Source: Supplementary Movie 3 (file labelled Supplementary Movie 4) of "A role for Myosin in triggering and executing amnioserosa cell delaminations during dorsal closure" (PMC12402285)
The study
The authors film living Drosophila embryos during dorsal closure, when the epidermis closes over the amnioserosa, an extra-embryonic epithelium. Some amnioserosa cells leave the sheet basally (delaminate) before closure ends. The authors study the cytoskeleton in these cells and test the effects of altering myosin activity.

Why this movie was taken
It is part of the basic description of delamination in embryos with no perturbation of myosin. Red is ECad:mTomato, marking E-cadherin at cell junctions. Green is most likely sqh:GFP, reporting non-muscle myosin II; if the file is Movie 4, green is utr:GFP, reporting actin. Single panel. Each frame is a maximum projection of the 3 most apical confocal planes, 1 µm apart, taken every 30 s. The printed clock runs from 0.0 to 19.5 min. Scale bar 10 µm.

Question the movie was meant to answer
Where is the green cytoskeletal reporter in a delaminating cell and its neighbours, and does its distribution change over time?

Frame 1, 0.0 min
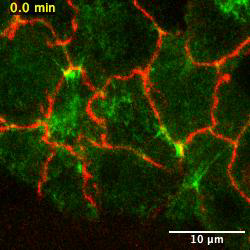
The amnioserosa is a thin, squamous epithelium whose cells are held together by E-cadherin junctions, and its contraction helps draw the epidermis closed over it. In other work on dorsal closure, these cells pulse: medial actomyosin networks assemble across the apical cortex, shrink the cell, then disassemble, with periods of about 1.5–6 min (PMC4656187). A cell that delaminates must shrink its apical face and give up its junctions while its neighbours close the space above it. The movie asks where force-generating myosin II (almost certainly sqh:GFP, judging from the order and look of the paper's other movies) gathers during that process, in the leaving cell or around it.

At the start the sheet is continuous, and no cell is yet unmistakably leaving. Two adjoining central cells, one narrow (about 55 µm²) and one broader (about 83 µm²), are the ones to follow. The curved junction between them and other wavy E-cadherin borders suggest that tension is low or uneven there, whereas straighter borders may be under more load. The reporter forms a diffuse medial patch in the narrow cell and a loose meshwork in the broader one, consistent with apical networks at some stage of a pulse. It is strongest at a short junction capping the narrow cell and near a vertex of the broader one, with fine spikes radiating from the cap, so contractile material is concentrated locally and does not form a complete ring around either cell.

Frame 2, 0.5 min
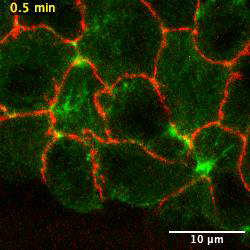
The contractile networks are remodelling within 30 s, as expected of pulsing amnioserosa cortex, and cells next to each other are doing different things. The broader central cell has largely lost its medial meshwork, leaving a small focus near its border and a bright patch at its far junction, so its apical network has probably disassembled. In the narrow cell, the diffuse medial patch now resolves into short filaments concentrated toward one side, while the reporter at its cap weakens and the flat cap becomes a rounded tip. That could reflect a contraction that is now relaxing.

The strongest accumulation is now in a small cell beyond the broader one. A loose fan of filaments there has condensed into a compact patch with a fine spike, lying in the apical cortex just inside a vertex where several cells meet. That is how a medial network looks as it contracts. The sheet has shifted and more junctions are in focus, so part of the brightening may come from the imaging depth. Neither central cell has lost apical area, and delamination is not yet evident.

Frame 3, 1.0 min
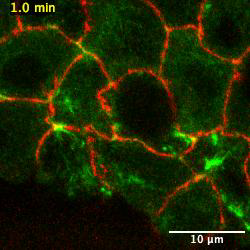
Contractile material is moving between neighbours, and the small cell beyond the broader central one now looks the most active. Its dense patch has separated from the E-cadherin vertex and lies fully within its apical face. A second, smaller patch appears just under its border, which has flattened from an arch to a nearly straight line. Local pulling by this cell's cortex could do that, though tension in the neighbours could too.

The narrow cell's filaments have shrunk to a short streak and its cap has lost most of its reporter, supporting the idea that its network is disassembling; its apical face has begun to widen. The broader cell is almost empty medially and bulges outward, while its shared junction is more crumpled, as expected of a slack cortex. Filaments now fan from the narrow cell's lower vertex into the lower neighbour, the cell directly beneath it, and meshwork appears in the cells at the sheet's visible edge, although some of this could be a focus change. No cell is clearly delaminating yet.

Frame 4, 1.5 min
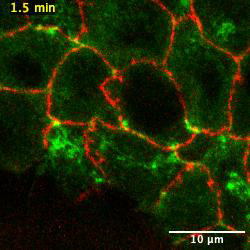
The lower neighbour, directly beneath the narrow cell, is now assembling a contractile network, while the two central cells are relaxed. Its fan of fine filaments has condensed within 30 s into a dense apical meshwork, still abutting the bright lower vertex of the narrow cell. This cell has narrowed between its side junctions, as expected if the network is pulling them inward, although a focus change could contribute.

The narrow cell has lost its last medial streak, completing the disassembly, and its border is smoother and rounder. It has widened from about 55 to 73 µm² since the start, and the broader cell, almost empty medially, has widened slightly to about 87 µm². Relaxation of their own cortex explains this, probably helped by contracting neighbours that stretch them. Their shared junction is still folded, suggesting low tension there. The broader cell keeps its reporter only at corners. The dense patch in the small cell beyond it has dispersed, while a clustered network persists deeper in what appears to be the same cell, so that patch was transient. No cell is clearly leaving yet.

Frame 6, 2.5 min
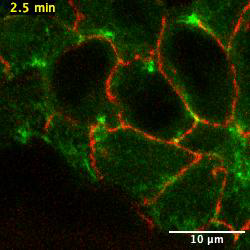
Contraction has passed on again. The dense network in the lower neighbour drew toward that cell's far side and then thinned to faint filaments within a minute, so it was a pulse. In the cell beneath both central cells, contractile material built up just across the side junction, which straightened as the reporter gathered there, leaving a compact focus at the top corner.

The broader central cell may be starting a new cycle: a focus has appeared inside its upper corner, beside a short, crumpled border. Its bulging side has flattened against the large neighbour beyond, trimming its apical area slightly, from about 88 to 84 µm². That neighbour has rounded out and emptied medially, keeping a strong patch at its far border, so it probably relaxed as the broader cell gave way. The shared junction between the central cells is smoother, suggesting less slack.

The narrow cell's outer E-cadherin borders have faded, but neighbouring junctions fade too, so the sheet probably shifted in depth, on top of steady bleaching. I see no sign of delamination yet.

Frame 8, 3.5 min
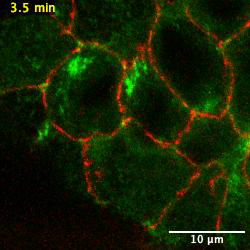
The broader central cell is now contracting, bearing out the earlier hint of a new cycle. Its corner focus spreads into a loose meshwork along the inner side of the shared junction, then condenses into a dense band. As it does, the junction straightens and shifts toward this cell, and the short crumpled border folds up to roughly half its length, so the cell loses apical width. An off-centre cortical network is probably reeling in the nearby membrane faster than junctional E-cadherin is removed.

The "narrow" cell is stretched in turn and is no longer narrow. Reporter flares along its cap at 3.0 min and fades by 3.5, when a compact network appears near its outer upper corner; stretch may have triggered this, but timing alone cannot show it. Its outer E-cadherin borders are back, supporting my reading that their fading was a depth shift.

The broader cell is a candidate for leaving, but an ordinary pulse would look the same unless its area fails to recover.

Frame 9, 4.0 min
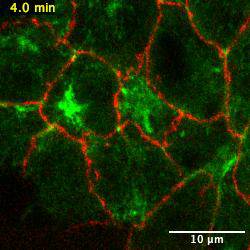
Both central cells are now contracting medially, as both did at the start of the movie, but the broader cell is the one giving up area. Its band beside the shared junction has spread within 30 s into a meshwork across most of its apical face, with a dense bar toward the opposite border, and reporter density roughly doubles. In the same 30 s the cell loses about a quarter of its area, from about 69 to 51 µm²: its zigzag upper border has drawn inward and its short far border looks doubled or folded, as if membrane and E-cadherin junction are buckling faster than they are removed. It is now well below its starting size, so it is the likelier candidate for leaving, though one strong pulse can still explain this.

The formerly narrow cell's corner network has become a larger, star-shaped mass on the same side but nearer its lower border, probably by cortical flow plus new assembly. The cell has shortened slightly, and its lower border is kinking. Its arms suggest a network pulling in several directions. This is about 4 min after its previous network, a normal pulse interval for this tissue (PMC4656187). Neither cell has a continuous reporter ring. E-cadherin gaps have filled in, probably through refocusing.

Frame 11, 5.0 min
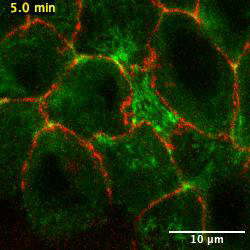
The broader central cell is holding its contraction while its neighbours' networks come and go, which makes it the stronger candidate for delamination. Its apical meshwork persists throughout this minute, still spanning most of the face at about twice the reporter density of its neighbours, and gains foci near the far corners. The apical face narrows between its long sides, from about 51 to 40 µm². The far short border collapses into a crumpled tuft, and the shared junction throws E-cadherin-rich loops toward the formerly narrow cell. This supports the idea that the cell is drawing in its perimeter faster than it removes junctional membrane; in other work on this tissue, ruffled junctions accompany medial actomyosin and are trimmed by endocytosis (PMC6291457). Tilting of the lateral membranes could contribute to the loops.

The formerly narrow cell's star-shaped network thins at 4.5 min and is gone by 5.0, so it was a pulse; the relaxed cell now bulges toward its shrinking neighbour. The cell beneath both central cells condenses a band and largely loses it within the minute, while the cell above gathers a fan of filaments against the arched border. Neighbours thus still look pulsatile, with no continuous reporter ring around the candidate.

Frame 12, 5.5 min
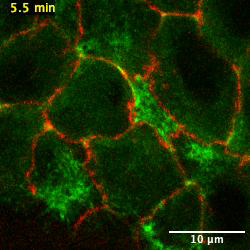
The broader central cell keeps contracting while its neighbours pulse around it, further strengthening it as the delamination candidate. Its meshwork reaches its highest density so far, well over twice that of its neighbours, and its apical face narrows into a strip, dropping from about 40 to 29 µm² in 30 s. The E-cadherin loops on the shared junction have flattened into a doubled, folded line against the dense network. They probably straightened as the formerly narrow cell, still empty medially, rounded out, with some of the folded membrane still present.

The lower neighbour assembles its second network, about 4 min after its first, filling much of its face within 30 s. Its convex side border draws inward and becomes wavy, as the cell beneath the two central ones loses its last foci and expands into that space. The small cell at the candidate's far end also gains a compact network, while the fan in the cell above disperses. Newly visible lower junctions suggest a slight depth shift, which may exaggerate these gains. The reporter remains mainly medial in the candidate, with no continuous ring around it.

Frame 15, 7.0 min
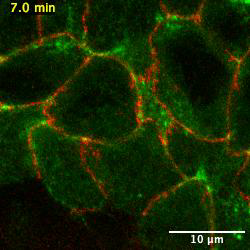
The candidate cell keeps losing area while its contractile network thins, the first sign here that its shrinkage is not reversing with each pulse. Its meshwork is still dense at 6.0 min and by 7.0 is looser, with foci at its ends. Density falls by about a quarter from its peak, yet stays about twice that of the neighbouring cells, so the network has weakened rather than disassembled. The apical face does not re-expand; it shrinks by another third, from about 29 to 20 µm², with E-cadherin crumpled along the shared junction and bunched at both ends. The remaining medial network could hold the lost area, with junction removal or pressure from expanding neighbours possibly helping; the movie cannot separate these.

The lower neighbour shows the contrast. Its network condenses into a dense band toward its outer side by 6.0 min, disperses over the next minute to near background, and the cell rounds out again. Its side junction keeps a folded double line, so slack membrane also follows an ordinary pulse and does not by itself mark delamination. The far-end cell's compact network also disperses, and a new focus appears near its lower vertex. No continuous reporter ring surrounds the candidate.

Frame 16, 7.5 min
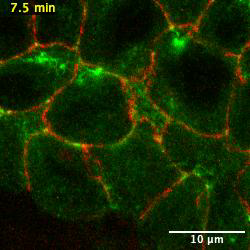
Contractile networks start up in three cells bordering or near the candidate, while the candidate's own network reaches its weakest point since constriction began. In the formerly narrow cell, patches appear within 30 s just inside the cap, where the brightest material at 7.0 min lay across the junction in the cell above; the cap loses its arch and shifts inward, trimming the apical face by about a tenth. The cell on its outer side gathers its border material into a dense bar within the apical face. The large cell on the candidate's far side forms a compact mass inside its upper corner, and the nearby vertex moves toward that cell, as expected if the cortex is pulling on it, though the sheet also moved.

The candidate's foci have faded into a more even mesh at about two thirds of peak density, still well above the relaxed medial cortex of its neighbours. It remains a thin strip of about 19 µm² with crumpled E-cadherin and does not re-expand even as these neighbours begin to contract. That strengthens the case for retained area loss, probably with the help of this residual network. Neighbouring material is corner-based and asymmetric, with no continuous ring around the candidate.

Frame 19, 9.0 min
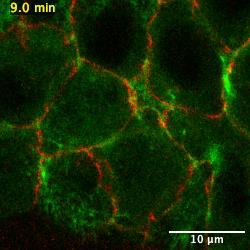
The candidate resumes shrinking as its contractile network recovers within the strip. Its fine apical meshwork never emptied, and by 8.5–9.0 min it is back to about four fifths of peak density, twice that of its neighbours. The strip narrows from about 19 to 14 µm², and the shared junction's crumpled E-cadherin shortens into a compact band. At its lower end the cell beneath swells upward, turning the short border into an arch that cuts into the candidate's face. Area loss is thus probably continuing through internal pulling and expanding neighbours together.

The neighbours' networks are brief. Patches in the large cell's upper corner largely disperse by 8.0 min and those under the formerly narrow cell's cap by 9.0; the large cell's far border then brightens sharply, away from the candidate. A smaller cloud of reporter gathers in the large cell right beside the candidate's far corner from 8.5 min. The lower neighbour gathers reporter at one corner at 8.0 min, loses its rounded shoulder there, then assembles a broad meshwork and narrows, its side junction buckling again by 9.0 min. No continuous ring surrounds the candidate, which still keeps an apical face.

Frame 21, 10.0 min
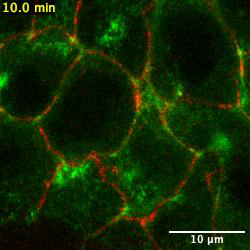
The candidate is closing down to a small wedge, from about 14 to 9 µm², with its recovered network filling what remains. Diffuse reporter spans the face at 9.5 and 10.0 min at a steady density about twice that of its neighbours, with E-cadherin bunched along the shared junction and fragmented at the far border. The arch below is now hard to trace. Internal contraction is thus probably still contributing, while the large cell on its far side widens and its bright far border fades, consistent with expanding neighbours taking up the space. In the large cell, the cloud beside the candidate's far corner condenses into a bright focus just outside the wedge.

The lower neighbour's third network, again about 4 min after the last, splits into a corner cluster and a medial patch, then concentrates into a bar under its border with the formerly narrow cell. That border shortens as its outer vertex is drawn inward, and the side junction still sheds a loop of slack E-cadherin. The formerly narrow cell has emptied medially and bulges, growing by about a quarter. New medial networks arise in the cell beneath and, within 30 s, in the cell above: unsynchronised pulses, not a ring around the candidate.

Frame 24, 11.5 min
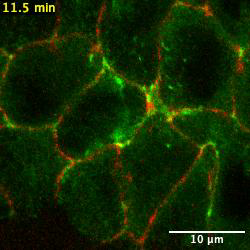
The candidate has almost lost its apical face: in this interval it goes from a wedge of about 8 µm² to a sliver, so delamination is now much the likeliest reading. Its own meshwork fills the triangle at 10.5 min and is compressed into a streak by 11.0. By 11.5 reporter and E-cadherin are packed together beside the remnant, probably because the converging junctions are merging faster than cadherin is removed.

Small, discrete reporter puncta now appear away from junctions: first in the large cell near the candidate's far corner at 10.5 min, one of them ring-like, then also in the cell above from 11.0. They are rounder and more separate than a medial network. They may be cortical foci of those cells, or parts of the candidate's body or other material lying beneath them.

The formerly narrow cell starts a new contraction next to the remnant. Reporter builds along its border with the cell beneath at 11.0, then spreads into its apical face by 11.5, joined by a second patch under the cap. The cap flattens and the cell narrows, so the candidate keeps closing even as this neighbour shrinks. Meanwhile the networks in the lower neighbour, the cell beneath and the cell above disperse. Reporter also brightens on the large cell's border near the candidate, but in separate stretches, not a continuous ring.

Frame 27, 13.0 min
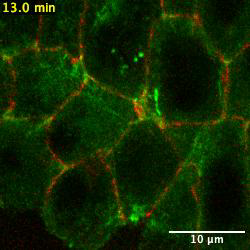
The candidate keeps only a tiny apical remnant, and it does not re-expand as contractions come and go around it, so its area loss now looks lasting, though exit is not complete. E-cadherin stays bunched on the side facing the formerly narrow cell, with mixed reporter and cadherin beside it. Junction removal probably lags behind constriction.

In the formerly narrow cell, the reporter leaves the lower vertex and condenses by 12.0 into a dense band under the cap, reaching toward the remnant. It thins to a streak by 12.5 and fine filaments by 13.0, as the cap straightens: another pulse, about 4 min after the previous one. The large cell then forms a sharp rod along its border with the remnant within 30 s, probably a local cortical cable pulling there, but one side is not a ring.

In the cell above, which is otherwise nearly empty medially, several bright puncta stand out at 12.5 and 13.0 min. Most lie about 7–10 µm from the remnant, some nearer at 13.0; at 30 s intervals they cannot be followed one by one.

Elsewhere pulsing continues: a dense patch arises in the lower neighbour's side, then reporter clusters at the pinched far tip of the cell beneath, whose rounded upper end abuts the remnant.

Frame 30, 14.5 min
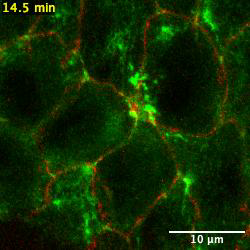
Contractile material accumulates around the delaminating candidate's remnant, the area of bright reporter there rising about threefold between 13.0 and 14.5 min. The large cell's rod breaks into short pieces by 13.5 min. Puncta like those seen in the cell above now lie within about 4–5 µm of the remnant, gather along the border between that cell and the large cell by 14.0, and by 14.5 bright clumps flank the bunched E-cadherin, with a smaller one facing the formerly narrow cell. If these are the same puncta, they moved in at roughly 5 µm/min. Neighbours' cortices may be pulling inward as the last junctions meet, but some clumps may be the candidate's own compacted network. The pattern is patchy, not a closed ring, and whether any apical face stays open can no longer be resolved.

The lower neighbour pulses strongly: an outer-side patch at 13.5 gives way to separate foci at 14.0, one near its upper vertex, then to a filament meshwork along its side junction. The cell narrows and that junction buckles, leaving a loop of E-cadherin in the cell beneath, whose pinched tip has reopened as its clusters disperse.

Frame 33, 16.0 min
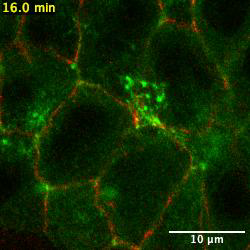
Contractile material around the delaminating candidate peaks and then spreads outward into an open array, rather than closing inward like a shrinking ring. At 15.0 min it lines up as a thick rod along the large cell's side, opposite a cadherin-rich clump facing the formerly narrow cell. By 15.5, when bright reporter covers the most area in the movie (about 11 µm²), a second bar caps the remnant toward the cell above; by 16.0 both have broken into puncta in a broken arc several micrometres across. The arc may be the neighbours' cortex organising around the exit site, or the candidate's own network fragmenting. The borders that would assign the puncta fade at 15.5–16.0, mostly through a depth shift, so partial reopening cannot be excluded either. The build-up itself was already strong at 15.0 with sharp borders, so focus does not explain it. E-cadherin persists as a short bar on the formerly narrow cell's side, so that contact is not yet dismantled.

The surrounding cells keep pulsing: the cell above gathers a dense meshwork at 15.0 that is largely gone 30 s later. The lower neighbour's network disperses, while the formerly narrow cell and the cell beneath widen, probably taking up space as their neighbours relax.

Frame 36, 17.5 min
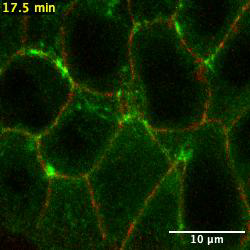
The delaminating candidate's remnant becomes the meeting point of its neighbours, while most of the contractile material around it is lost: bright reporter there falls about fivefold by 17.5 min. At 16.5 min the puncta on the large cell's side are replaced by a smooth curved cable. With short bars and puncta, it outlines the remnant more completely than before, but it is open toward the formerly narrow cell and mostly gone 30 s later. The cable is probably a brief cortical contraction, though which cell owns it is unclear. By 17.5 reporter persists mainly as a cap over the cell beneath, whose rounded top has sharpened as its sides straightened, as if drawn toward the exit site.

E-cadherin there breaks into short pieces and falls by about half relative to other junctions, so the loss exceeds the bleaching of the whole sheet and suggests junction dismantling. A faint patch a few micrometres wide remains between the neighbours. Sharper borders suggest a depth shift, so this could be reopened apex or the cell's deeper body; exit is not proven.

The formerly narrow cell starts another pulse, filaments spreading beneath its cap from its outer vertex, and the lower neighbour's buckled side junction straightens.

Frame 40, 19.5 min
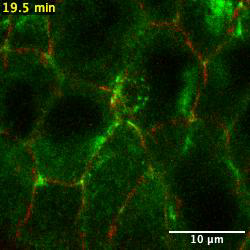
The delaminating candidate's apical patch closes to a narrow, E-cadherin-rich seam about 5 µm long by 18.5 min, bringing the formerly narrow cell and the large cell almost into contact, so its surface exit looks nearly complete. A seam of this shape would leave a new junction between those two cells rather than a rosette. The cell above assembles a meshwork beside the seam, then by 19.0 its filaments converge on that end; a finer fan lies on the large cell's side, after two compact foci appear in the large cell at 18.5. Neighbouring cortices are probably pulling as the gap seals.

At 19.5 reporter clumps along the cadherin-rich seam, and a dark area about 3 µm wide, ringed by puncta, appears beside it on the large cell's side. Nearby borders fade sharply at the same moment, as they did with the 16.0 arc, so both probably show the candidate's deeper body, though reopening remains possible.

The formerly narrow cell's lower meshwork gives way to a patch on its border with the cell beneath, whose own foci disperse. Overall, the reporter was mainly medial during apical shrinkage, then patchy around the remnant, while the neighbours kept pulsing asynchronously; no persistent closing ring appeared.

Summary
The amnioserosa is an epithelium whose cells pull on shared E-cadherin junctions with transient apical actomyosin networks. Here, two cells that could be followed pulsed about every 4 min, out of phase with each other, as expected for this tissue (1.5–6 min, PMC4656187); relaxed cells widened as others narrowed. One central cell departed from this pattern. It was broad (83–88 µm²) and emptied medially by 1–2 min, then condensed an off-centre network by 3.5 min that spread across its apex at 4.0. It shrank to 51 µm² at 4.0 min, 29 at 5.5, 19 at 7.5 and 9 at 10.0, with no re-expansion, while its junctions crumpled. Its network weakened to about two thirds of peak density at 7.5 min and recovered by 9 min, but never disassembled. The face became a sliver by 11.5 min. From 13 to 19.5 min its cadherin-rich remnant gathered rods, puncta and a brief cable while neighbours moved together. Surface exit looks nearly complete at 18.5 min, but depth shifts and the three-plane projection leave basal exit unproven.

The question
The reporter, almost certainly myosin II from the order and look of the paper's other movies, changes distribution. In the delaminating cell it is mainly medial during constriction: beside one junction at 3.5 min, then across the shrinking apex from 4.0 to about 10.5 min at about twice its neighbours' density. From 10.5 min discrete puncta appear in the large cell and the cell above, and lie close to the remnant by 13.5. Around the remnant the reporter forms a rod on the large neighbour's side (13.0), builds about fourfold to a peak at 15.5, forms a partial cable (16.5), falls by 17.5, and ends as seam clumps with puncta (19.5). Neighbours carry pulsed medial and border networks, with no persistent closed ring. The movie answers clearly for shrinkage but only partly for the end, where ownership of the signal is ambiguous.

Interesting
First, the candidate failed to relax: its medial network persisted for more than 6 min and its area only fell, while two neighbours completed whole contraction cycles. Persistent myosin may thus act as the ratchet, perhaps with junction removal or neighbour pressure. Confidence is moderate, from one cell; area–reporter correlation across many cells and laser cuts of its cortex or neighbours could test it.

Second, E-cadherin folded and bunched as the cell shrank, stayed as a clump facing the formerly narrow cell, then fell by about half relative to other junctions between 16.0 and 17.5 min, beyond general bleaching. Constriction may outpace junction removal, unequally between sides. In this tissue endocytosis trims ruffled junctions, and blocking Rab5 leaves them ruffled (PMC6291457), but ordinary pulses buckled junctions here too. Membrane markers, photobleaching and reduced endocytosis in delaminating cells could test this.

Third, puncta gathered from 7–10 µm away toward the exit site (if they are the same puncta), then formed the 16.0 min arc and the surround of a dark area about 3 µm wide at 19.5 min. They may be neighbours' cortex, the sinking cell's fragmenting cortex or material beneath the sheet. Similar puncta flank the leaving cell in what is probably the paper's actin movie, but that cell ends in a compact rosette node, whereas this one ends in a seam. Confidence in their origin is low. Mosaic labelling with deeper z-stacks would assign them, and a caspase sensor could test for apoptosis.

